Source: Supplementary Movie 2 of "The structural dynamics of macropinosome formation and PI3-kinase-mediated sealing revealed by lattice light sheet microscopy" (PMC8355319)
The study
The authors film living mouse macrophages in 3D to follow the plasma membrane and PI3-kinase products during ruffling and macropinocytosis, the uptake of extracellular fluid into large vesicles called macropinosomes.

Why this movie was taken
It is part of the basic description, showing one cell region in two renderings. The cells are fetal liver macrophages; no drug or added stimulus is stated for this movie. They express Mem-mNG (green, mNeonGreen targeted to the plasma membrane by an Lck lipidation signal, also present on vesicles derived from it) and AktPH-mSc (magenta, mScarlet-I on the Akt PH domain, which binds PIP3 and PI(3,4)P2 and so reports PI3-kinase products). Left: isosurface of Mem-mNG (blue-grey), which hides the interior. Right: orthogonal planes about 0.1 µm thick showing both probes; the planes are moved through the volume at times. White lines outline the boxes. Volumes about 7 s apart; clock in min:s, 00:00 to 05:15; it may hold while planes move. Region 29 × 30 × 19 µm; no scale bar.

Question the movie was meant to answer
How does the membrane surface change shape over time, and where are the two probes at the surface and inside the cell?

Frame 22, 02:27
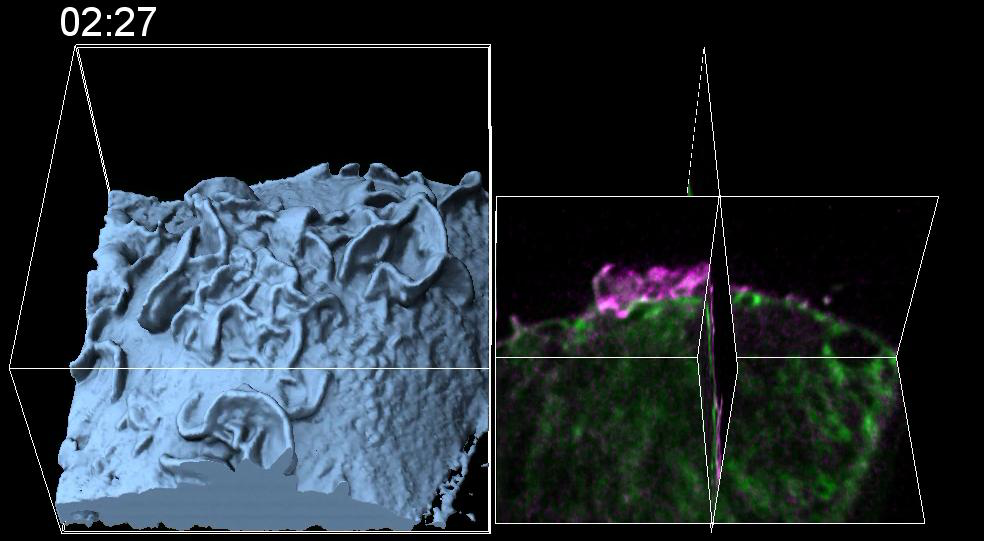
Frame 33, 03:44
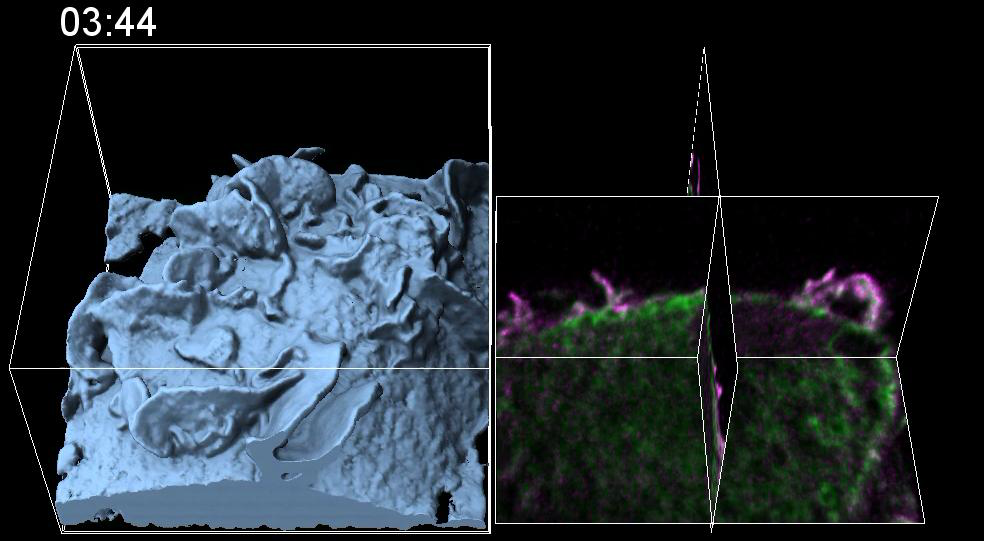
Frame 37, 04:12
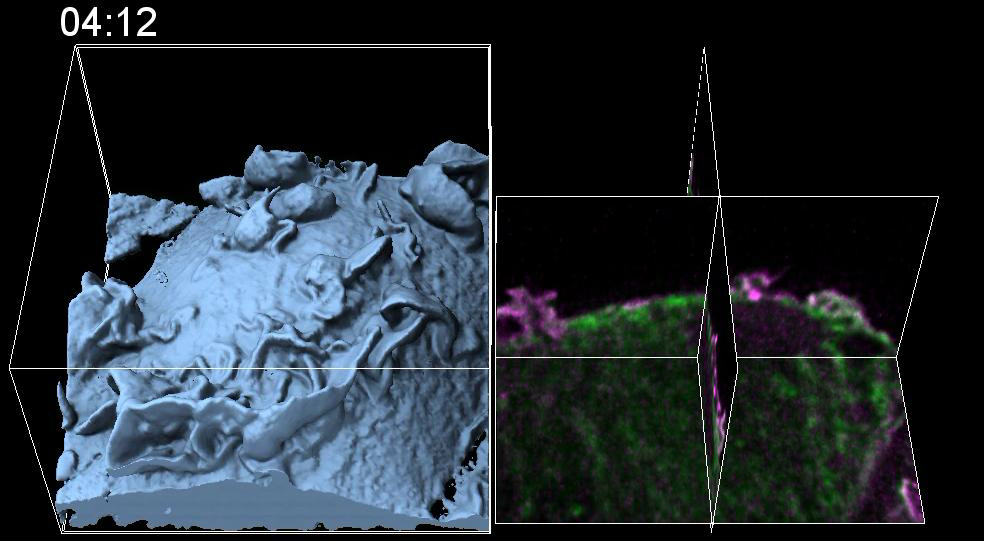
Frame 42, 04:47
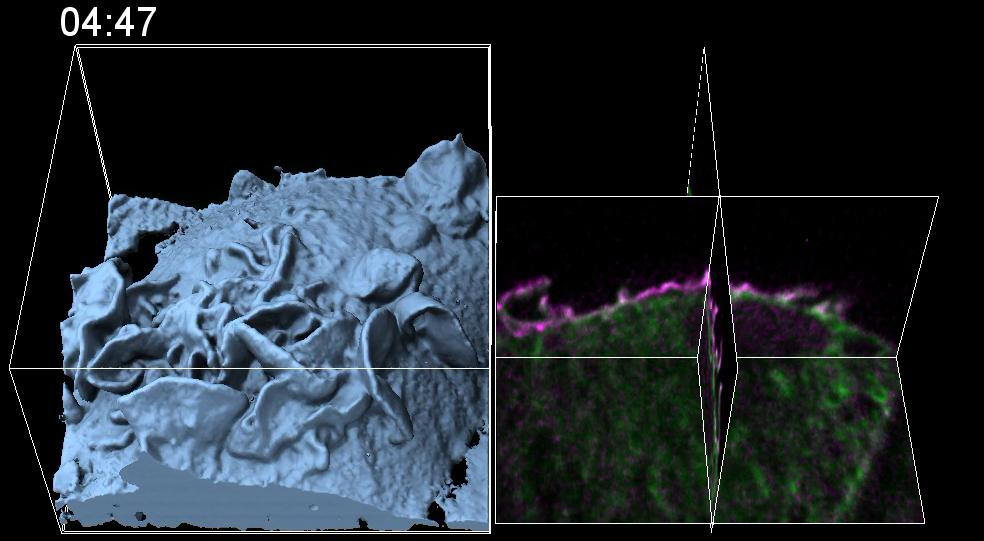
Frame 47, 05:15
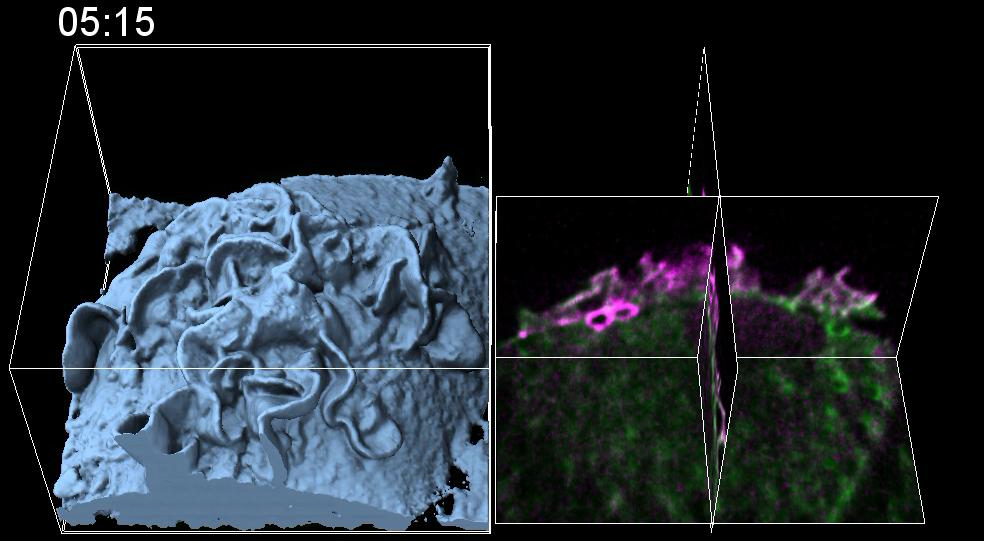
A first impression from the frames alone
PI3-kinase products build up on two adjoining compartments whose outlines already exist, and in near synchrony. Seen: the dark centres are outlined at 04:54 while AktPH is weak. By 05:15 AktPH around them has roughly doubled with Mem-mNG level, and both rings brighten together. The sections at 05:15 (frames 106-112 and 164-168) show them as compact in depth. Known: AktPH is often reported to peak on cups before or during closure. The study describes recruitment after closure and lists a closure at 05:15. Inference: the signal may mark a sealing or early post-sealing step. Synchrony in neighbours suggests one parent cup divided by a partition, or a shared local signal, rather than two independent closures. No neck is seen to seal.

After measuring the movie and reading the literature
Two neighbouring fluid pockets gain PI3-kinase signal together
Two touching pockets under a macrophage's ruffles gain a strong PI3-kinase lipid signal over the same half minute, as the paper already pictures and describes for newly closed macropinosomes; why this one pair rises together is not shown.

What is untested comes first. The sealing moment of these two pockets is not seen, and the movie gives only one fixed plane while the signal rises. My in-plane test for an opening failed its open-cup control. Whether the signal follows or precedes sealing in this pair is therefore inferred.

The observation itself holds, for one pair in one cell. Macrophages drink by closing ruffles into vesicles, and new vesicles carry a burst of PI3-kinase lipids. At 04:54 two dark centres under the ruffles are already outlined by membrane probe, with AktPH mainly on their outward caps. By 05:15 AktPH has risen 2.6-fold on the left and 3.3-fold on the right, as lower bounds because pixels saturate. Half-rise times differ by about 0.2 frame, less than the 7 s sampling. Membrane probe is level on the left but rises about 1.5-fold on the right, whose dark centre also fades in the fixed plane, so some movement through the plane is likely there. Cytosolic signal is flat, which argues against display gain.

At 05:15 the rings are compact, about 2 um deep, with bright caps on both sides. A coarse 3D path test gives barriers of 179-191 to the outside and between the lumens, against 54-90 under open or larger folds. This fits two closed compartments, although bright rims inflate the value and narrow necks would be missed. The second plane sweep redraws the same volume and adds no evidence.

The cause of synchrony cannot be told. In Movie 3, three rings 3-9 um apart rise within 0.4 frame, while a fourth ring, the nearest to one of them, rose about four frames earlier. Three of six non-ring ruffle windows also peak with the rings there, which points to regional signal more than to a shared cup. Movie 4 shows the same event from the side. Movie 8 looks similar by eye but my measurement did not confirm it.

The paper largely has this. Fig. 1d is this time point with these two rings; the movie description names the closure and AktPH at 05:15; the text and Figs 2, 4 and 5 report post-closure recruitment and several macropinosomes per ruffle area. New here is only a time course for one pair. Nearly simultaneous release from lobed cups is reported in Dictyostelium, and macrophage PIP3 can peak before final cup closure. This is an ordinary, real event.

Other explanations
Timing of AktPH:
1. The AktPH rise begins before sealing, through an open neck: 0.2, not excluded.
2. AktPH-rich membrane moving into the fixed plane explains most of the rise: 0.1. Against: lumen positions stay within a few pixels over 5 frames and left Mem-mNG is level. For: the right ring's membrane rises and its lumen fades.
3. One lobed compartment or fold cut twice: 0.1. Against: 3D barrier between lumens 191; not excluded at 0.5 um steps.
4. Display gain: against, flat cytosol.
Cause of synchrony (cannot be told from this movie):
a. Regional PI3-kinase activity with separate closures: 0.6. For: in Movie 3, 3 of 6 non-ring ruffle windows also peak at frames 37-38, together with the rings. Against: P1 is out of step.
b. One parent cup partitioned: 0.2. Against: at frames 42-43 the dark centres appear separately with no earlier shared lumen in that plane.
c. Chance: 0.2; with one pair it cannot be rejected.

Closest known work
PMC8355319 (opened; source, nearest): pictures these same rings and reports post-closure recruitment and several macropinosomes per ruffle area. Left as new: only the time course and small lag of this one pair.
PMC7614961 (opened, passages): lobed Dictyostelium cups release 'several macropinosomes ... almost simultaneously'. Same: near-simultaneous neighbours. Differs: amoeba, visible parent cup.
PMC4310286 (opened, passages): in macrophages PIP3 peaks about 20 s after ruffle closure, and PI(3,4)P2 appears during cup closure. Same: transient signal over tens of seconds. Differs: phase-contrast timing, BtkPH probe. It warns that a peak can precede final cup closure.
PMC5813501 (not opened; abstract): proposed PIP3 self-amplification in cups.

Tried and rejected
Rim tracing by brightest pixel drifted to neighbouring folds; fixed annulus used instead. In-plane barrier test rejected: failed its open-cup control at 3 of 3 points. Movie 8 window traces did not separate rings from ruffle; the upper window showed no sustained rise. The enclosed-hole test missed the right lumen in planes 107-108, where it is visible by eye. Treating the second plane sweep as independent was rejected: it redraws the same volume. An early claim that distant rings are generally as synchronous as neighbours was narrowed after ring P1 was found about 4 frames out of step. Movie 3 rings were hand-picked and saturate, so their lags are approximate.

